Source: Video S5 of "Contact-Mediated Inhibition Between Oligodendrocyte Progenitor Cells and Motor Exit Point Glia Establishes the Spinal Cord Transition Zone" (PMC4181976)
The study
The authors use live imaging of transgenic zebrafish embryos to study the glial cells around the motor exit point (MEP), where spinal motor axons cross between the spinal cord and the periphery.

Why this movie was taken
To follow foxd3-expressing cells relative to the edge of the spinal cord. The embryo is Gt(foxd3:mcherry);Tg(gfap:egfp), with no treatment stated. Red (mCherry) reports foxd3 expression; green (EGFP) labels gfap+ radial glia and their endfeet, which serve as a landmark for the lateral edge of the cord. Left: lateral view. Middle: same time points turned 90 degrees, as a cross-section. Right: foxd3:mCherry alone, in grey, without annotation. The blue dot is the authors' mark on a foxd3+ cell they followed. Spinning-disc confocal z-stacks, every 10 min; an excerpt of a 24-h recording begun at 48 h postfertilization. The printed clock (h:min) runs 00:00 to 16:30; the exact age at 00:00 is not stated. No scale bar.

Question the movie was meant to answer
Where are foxd3+ cells relative to the gfap+ edge of the spinal cord, and do their position, shape or number change over time?

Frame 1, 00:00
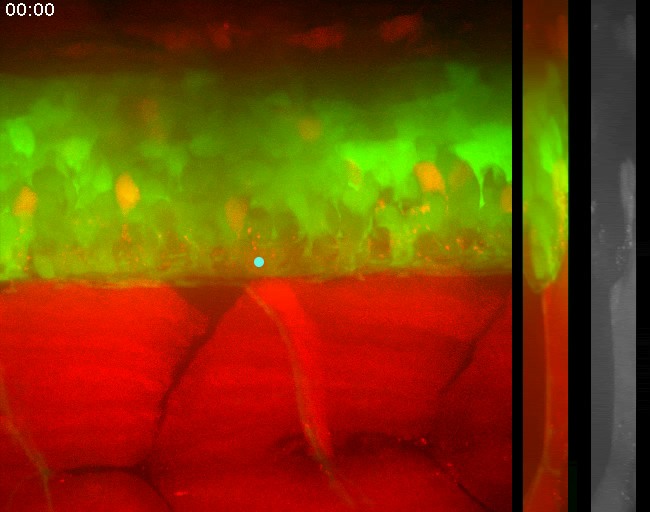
This is the border where spinal motor axons leave the cord. Inside, gfap+ radial glia span the cord, and their endfeet form its outer limit; outside, each motor root runs ventrally between muscle segments, accompanied by peripheral glia. In zebrafish, foxd3 is expressed in neural crest and its glial derivatives, but also in some spinal neurons and in muscle precursors, so mCherry alone does not identify a glial cell. The movie asks on which side of the endfeet the foxd3+ cells lie, and whether they stay there, change shape or multiply.

At the start, the gfap+ territory ends sharply at the ventral edge of the cord, and one motor nerve emerges just below the marked cell and descends into the myotome. The mark places that foxd3+ cell still within the gfap+ cord, close to the nerve's exit, although its outline is hard to resolve. Several rounded foxd3+ somata sit more dorsally, probably interneurons, with mCherry-bearing puncta ventral to them that could be debris or aggregated reporter. The nerve carries faint signal from both reporters, consistent with glia already along it, but strong mCherry in the surrounding muscle, split by dark myosepta, makes peripheral foxd3+ cells hard to separate. One frame cannot show where the marked cell came from or whether it is moving.

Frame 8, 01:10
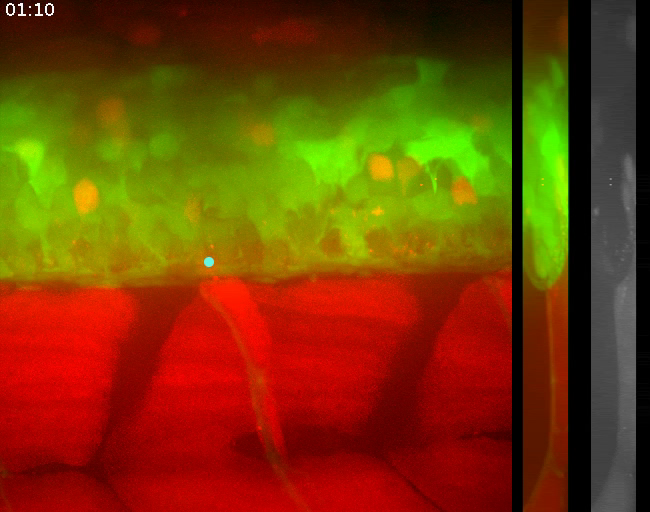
The marked foxd3+ cell stays in the cord, just inside the endfeet and dorsal to the motor exit point. The whole embryo shifts along its body axis during this hour, carrying cord, muscle and nerve together. Measured against the nerve root, the marked cell barely moves, and neither crossing of the boundary nor division is visible. The gfap+ edge also stays sharp, so the glial limit shows no obvious opening as the axons continue to pass through it.

The larger foxd3+ somata keep their spacing too, as expected of settled neurons. One of them shows a thin, beaded mCherry+ process running ventrally, clearest around 00:50 to 01:00. This refines the earlier reading of the puncta: some probably lie along neurites rather than being debris. Other puncta appear and fade, and a neighbouring soma dims, but the myosepta also look wider, so a change in imaging depth could explain this without any loss of foxd3 expression.

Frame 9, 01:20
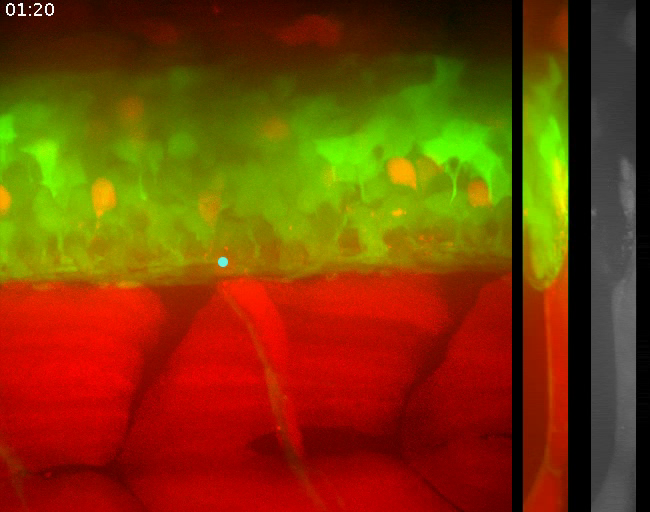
The marked foxd3+ cell still sits inside the gfap+ endfeet, just dorsal to the motor exit point, and shows no crossing or division in these ten minutes. Cord, nerve and myotomes jump together back along the body axis, opposite to their earlier steady slide and undoing about a third of it. Growth would not reverse like this, so the embryo probably moved in its mount, and the cell's apparent displacement is carried by it.

The dark myosepta narrow abruptly in the same step, far too fast for muscle segments to remodel. This supports a shift in imaging depth, so the dimming noted earlier need not mean lost foxd3 expression. At this level, slender gfap+ processes stand out between unlabelled cell bodies, as expected of radial glia reaching toward the cord surface. Some dorsal foxd3+ somata taper ventrally, which fits neurons with neurites, while the cross-section places foxd3+ signal along the lateral cord. Several ventral puncta have faded, but the depth change prevents reading this as clearance.

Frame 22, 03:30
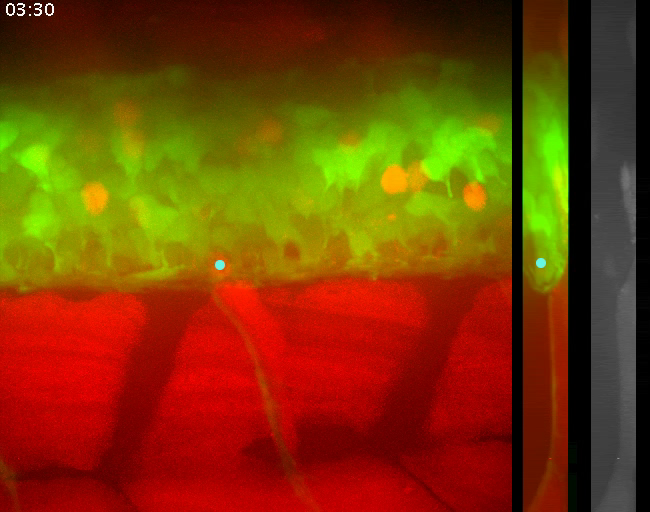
The marked foxd3+ cell remains inside the cord for these two hours, and its position there is now better supported. From 01:40 the authors also mark it in cross-section, where it lies in the ventral cord within the gfap+ outline. A small, rounded rim of mCherry becomes visible around the mark from about 02:20, so the cell may be switching on more reporter or simply coming into better view. It has neither approached the root measurably nor sent a visible process through the endfeet. A precursor poised to leave along the motor axons remains a possibility, but a resident neuron would look the same so far.

In cross-section, cord, nerve and marked cell shift together, and the myosepta widen steadily again. A slow drift in depth explains both, and probably also why some dorsal foxd3+ somata brighten or appear while others fade. None visibly divides.

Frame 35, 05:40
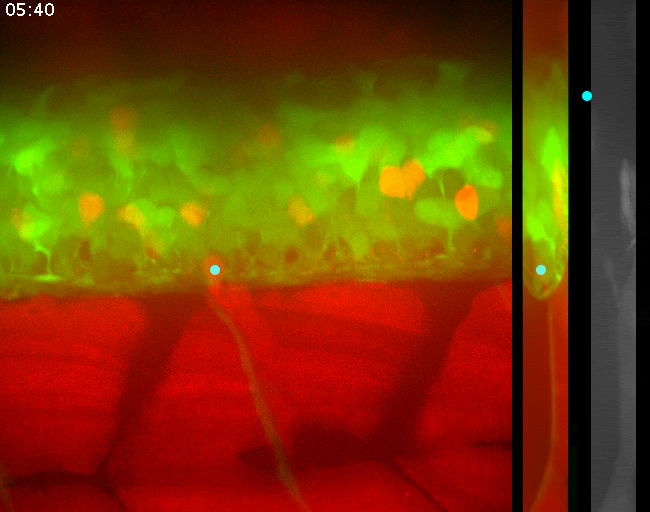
The marked foxd3+ cell still lies within the gfap+ cord at the motor exit point, but may now be reaching toward the root. Its mCherry rim grows brighter and fuller, especially by 05:20 to 05:40, and faint signal continues ventrally to where the nerve begins. The mCherry-only cross-section now shows a thin, oblique strand in the ventral cord, where there was only a diffuse patch. This could be an extending process, as expected of a cell preparing to exit, but a motor neuron's axon or better focus would look similar. The soma has not crossed: mark and cord edge shift ventrally together, so that displacement belongs to the embryo.

More dorsally, several foxd3+ somata brighten gradually from about 04:40. They emerge separately, without visible division, so rising reporter or depth drift is likelier than proliferation. Depth still contributes, because a radial glial process and its endfoot also sharpen nearby.

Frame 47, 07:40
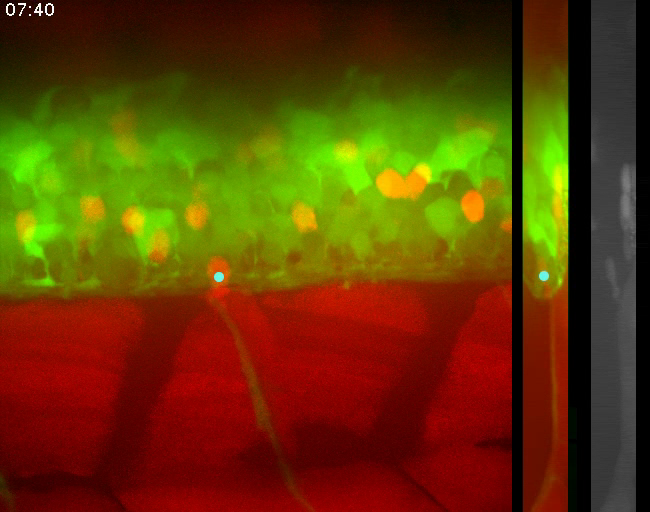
The marked foxd3+ cell now repeatedly reaches out of the cord along the motor root, while its soma stays inside. The process seen at 05:40 is gone ten minutes later, and by 06:30 the cell is again a compact oval. A bulge crosses the edge at 06:50 and withdraws by 07:10. The longest reach follows at 07:20, a ragged, beaded extension along the proximal root, and from 07:30 a short bulge remains at the exit point. The mCherry-only cross-section shows the same body stretching toward the edge, shortening and stretching again, and it brightens over these two hours.

Reversals within ten to twenty minutes, with the nerve's appearance nearly unchanged, fit actin-driven probing along axons better than an established motor axon or focus drift, which weakens the neuron reading. Centrally derived glia of more than one kind leave through motor exit points, but in other zebrafish work perineurial glia lack foxd3, whereas motor exit point glia express it (PMC7886336). This cell is therefore probably a motor exit point glial precursor testing its route. A neighbouring peripheral cell touching it remains possible. The mark's slight ventral shift does not show soma exit: the rounded body still lies dorsal to the edge.

Muscle mCherry falls by about a fifth while foxd3+ neurons stay bright, so muscle is probably losing reporter rather than the whole display dimming. More dorsal foxd3+ somata sharpen without visible division.

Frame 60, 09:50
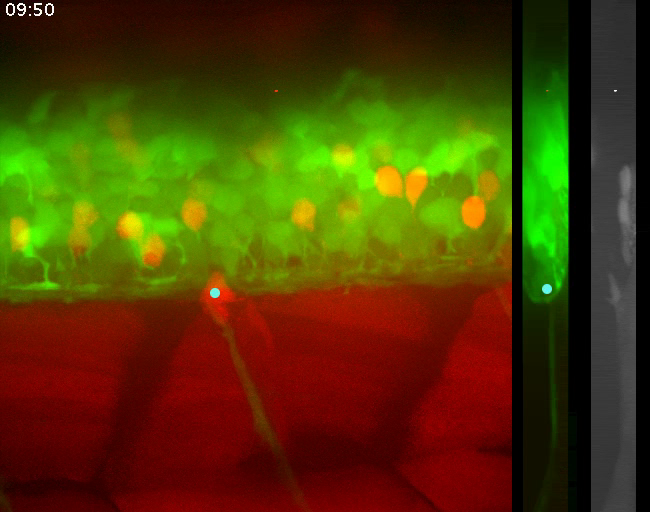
The marked foxd3+ cell is now moving its body into the motor exit point, where earlier it only probed the root with processes. Its soma descends gradually, mostly after 08:00, and by 09:50 it straddles the gfap+ edge. The cord edge shifts ventrally much less over this time, so most of this displacement is the cell's own. The leading side first stays compact, spreads briefly along the edge around 09:10 to 09:30, then reaches down the proximal root by 09:50. The mCherry-only cross-section agrees, with the spindle lying lower and ending in short branches. Process first, soma later is how migrating glia usually advance, probably with the axons as a track, and a settled motor neuron would not be expected to do this. Exit is not complete.

The cross-section's faded mCherry is display rescaling, since the grey view keeps its signal. Two overlapping dorsal somata separate, one with a ventral taper, without visible mitosis, so they were probably already two neurons.

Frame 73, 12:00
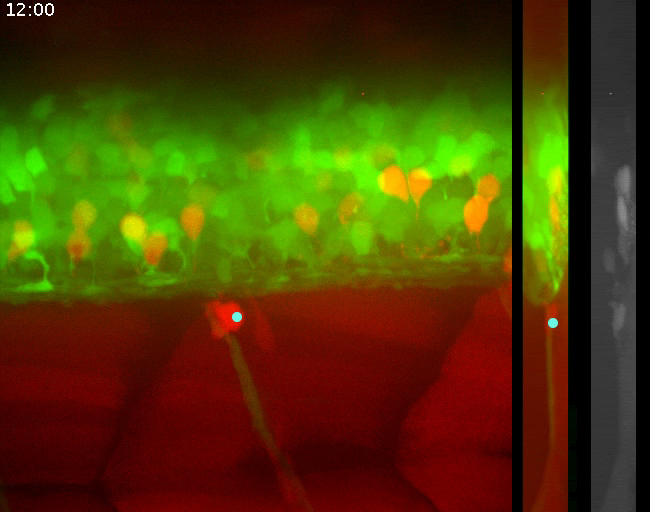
The marked foxd3+ cell squeezes through the motor exit point and becomes a peripheral cell on the proximal motor root. At 10:10 its soma still straddles the endfeet while a process reaches well down the root. By 10:20 the cell is an hourglass, one lobe at the edge joined by a narrow waist to a second lobe on the root, and the cross-section shows the same pair. Over the next half hour the outer lobe rounds up and enlarges as the inner one shrinks, so the contents are passing through the waist; this is one cell crossing, not two daughters separating. By 10:50 the body lies outside, with a thin tail reaching back through the endfeet that lingers until about 11:40. The passage is much faster than the hours of probing, as if fitting the nucleus through the exit point were the limiting step. The gfap+ edge looks continuous afterwards, so the cell probably used a small local gap.

From 11:00 it hardly advances, staying against the root beside the cord. A dimmer mCherry+ lobe on the root's other side is continuous with the former trailing part, so it is probably the same cell beginning to straddle the axons. Its foxd3 reporter and place on the proximal root fit motor exit point glia, which in zebrafish leave the cord and myelinate this stretch (PMC6190867).

The mCherry-only cross-section also reveals another foxd3+ spindle still inside the ventral cord from about 10:10. It probably matches an mCherry+ soma visible at the margin of the field, above a neighbouring motor root.

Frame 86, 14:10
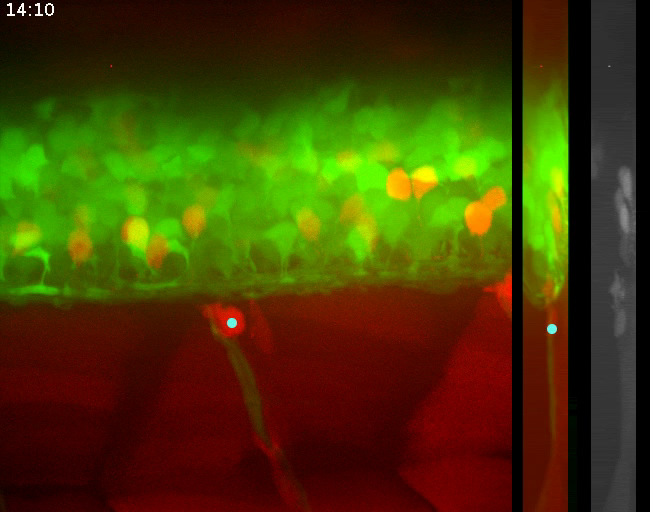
A second foxd3+ cell now leaves the cord at a neighbouring motor root, while the marked cell holds its place on its own. A faint nerve-like strand descends below the second cell, about one segment from the marked root. At 12:00 its soma lies within the gfap+ edge. Thin mCherry+ signal runs along the edge and the root by 13:10, a patch lies outside by 13:30, and at 13:40 a pointed process extends along the cord surface. By 14:00 most of the visible body is outside. The mCherry-only cross-section shows the same sequence: the spindle sends a thread ventrally, narrows as it crosses, then gathers at the edge. Nearby neurons barely shift, so drift does not explain this. A process first and a quick soma passage repeat what the marked cell did, which suggests a regular programme. In other zebrafish work one foxd3+ precursor was found in the ventral cord per hemisegment (PMC7886336). The field still cuts off much of this cell.

The marked cell advances only a fraction of its own width and does not divide, but its edge stays active. It pushes short branches over the root around 12:40, draws out a tapered tip down the nerve from about 13:00 to 13:40, and is rounded again by 13:50.

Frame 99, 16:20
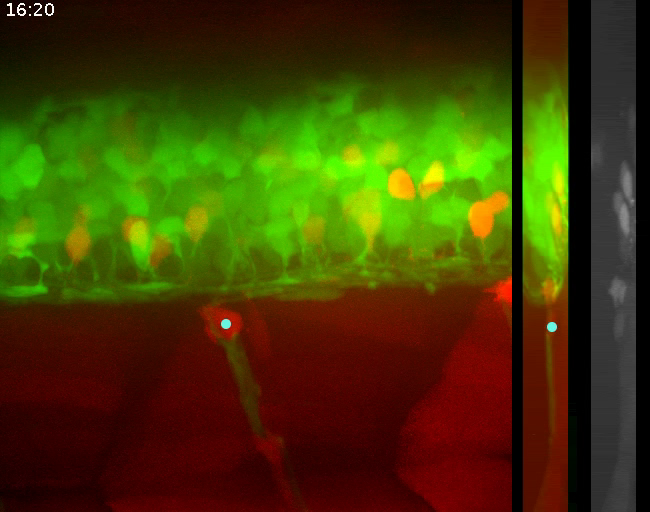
The marked foxd3+ cell has settled on its root and seems to be turning from travel to covering the axons. Its distance from the gfap+ edge hardly changes over these two hours. At 14:10 its rounded body lay mainly to one side of the nerve, with part of the root exposed beside it; by 16:20 its mCherry+ margin is broader and less regular and caps the top of the root. This could be early ensheathment, but a slight rotation could contribute, and these reporters cannot show myelin. The cell has not divided.

Its mCherry also fades, by about a third above background in the mCherry-only cross-section, while dorsal neurons hold their brightness and the second cell brightens. Bleaching or display changes should have affected these too, so the marked cell may be spreading thinner or lowering reporter production. In other work foxd3 expression persists in motor exit point glia for days (PMC6190867), which favours spreading.

The second foxd3+ cell has also stopped at the cord surface, over its own root. It keeps its point along the surface and puts out shorter ones toward the root, while its visible part fills out.

The endfeet remain a continuous limit, and a flat gfap+ patch appearing there from about 15:10 could be endfoot spreading or a depth change. Farther along the nerve, an mCherry+ swelling enlarges, probably a separate peripheral glial cell.

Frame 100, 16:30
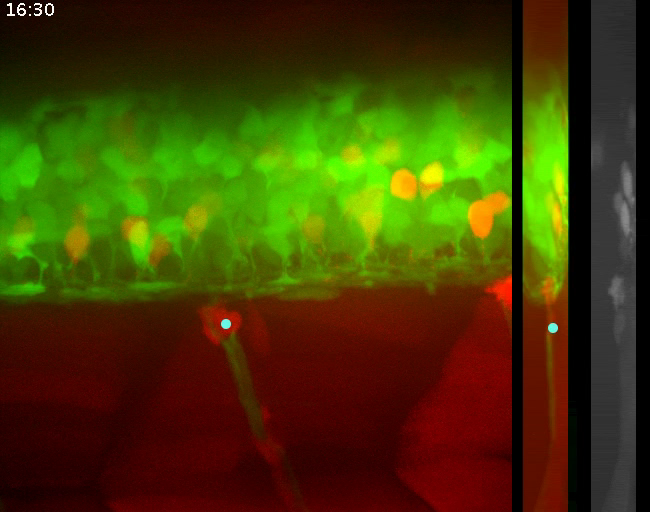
The marked foxd3+ cell stays settled at the top of its motor root, and nothing in these last ten minutes moves it farther along the nerve or back toward the cord. Its mCherry+ margin is slightly more lobed around the axons, so the cell edge probably remains active while the soma is anchored. One frame cannot separate that from flicker, and ensheathment remains a guess. The second foxd3+ cell also holds its place at the cord surface, with only its short points changing. The gfap+ endfeet still form a continuous limit.

The swelling farther along the nerve looks slimmer again, so its earlier enlargement may have been a passing shape change rather than growth. Two dorsal foxd3+ somata alter slightly in outline without dividing.

Over the whole movie, the marked cell went from inside the gfap+ edge to outside it by migration, without visible division, and then stopped, which still fits motor exit point glia best.

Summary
At the motor exit point, spinal axons leave the cord through a limit formed by gfap+ radial glial endfeet, and glia can use the same route. The marked foxd3+ cell is placed inside the ventral cord at 00:00 and is resolved from about 02:20, lying medial to the nerve in cross-section. It brightened, then sent out short-lived processes to the root at 05:40, 06:50 and 07:20 while its soma stayed inside. The soma descended after 08:00 and straddled the endfeet from about 09:50 to 10:10. It was pinched into an hourglass at 10:20 and lay outside by 10:50, with a thin tail lingering to about 11:40. It then stayed at the top of the root, first probing down the nerve, later becoming broader, more lobed and dimmer, possibly in early ensheathment. A second foxd3+ cell left the cord at a neighbouring root between about 13:30 and 14:00 and stopped at the surface. The endfeet looked continuous throughout. The foxd3 reporter, the exit from the cord and the proximal position fit motor exit point glia; perineurial glia lack foxd3 in other work (PMC7886336). Neither lineage nor myelin was tested here.

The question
The movie answers clearly for position and shape, and partly for number. The marked cell starts inside the gfap+ edge in both views, reaches toward the root (05:40 to 07:40), straddles the edge (09:50 to 10:10) and is outside from about 10:50 to 16:30. As it descends it also moves outward from near the midline to the nerve. It changes from a faint rounded cell to an elongated one, an hourglass during passage, a rounded cell, then a lobed one against the axons. It does not visibly divide, so one foxd3+ cell is added to this root by migration, and a second to the neighbouring root. More foxd3+ somata become visible inside the cord, but depth drift and rising reporter prevent a true count. Muscle mCherry fell to less than half its starting brightness while neurons stayed bright, so peripheral cells are easier to see late than early.

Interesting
1. The marked cell probes and withdraws for hours, but its soma passes the endfeet in under an hour, with a pinched waist. Squeezing the nucleus through a small gap may be limiting. Timing is fairly sure, mechanism a guess. Blocking matrix metalloproteinases stalls these cells in the cord (PMC7886336), so opening the matrix may set the waiting time. Nuclear and membrane labels with faster imaging would separate waiting from squeezing.

2. Both cells stop beside the cord although the nerves continue. In other work motor exit point glia divide after exit to populate the root (PMC6190867), but the marked cell does not divide in over five hours outside. Longer imaging would show whether it divides later, and ablating peripheral glia farther along would test whether they hold it in place. The second cell is cut off by the field.

3. mCherry rises in the marked cell before exit, also in cross-section, and falls afterwards while neurons do not dim. Earlier work found foxd3 in these cells before exit (PMC6190867) and showed that mutants fail to leave the cord (PMC7886336), so the rise may belong to the exit programme. The later fall could be thinning of the cell or lower expression. A membrane label and in situ hybridization at this stage would tell them apart.

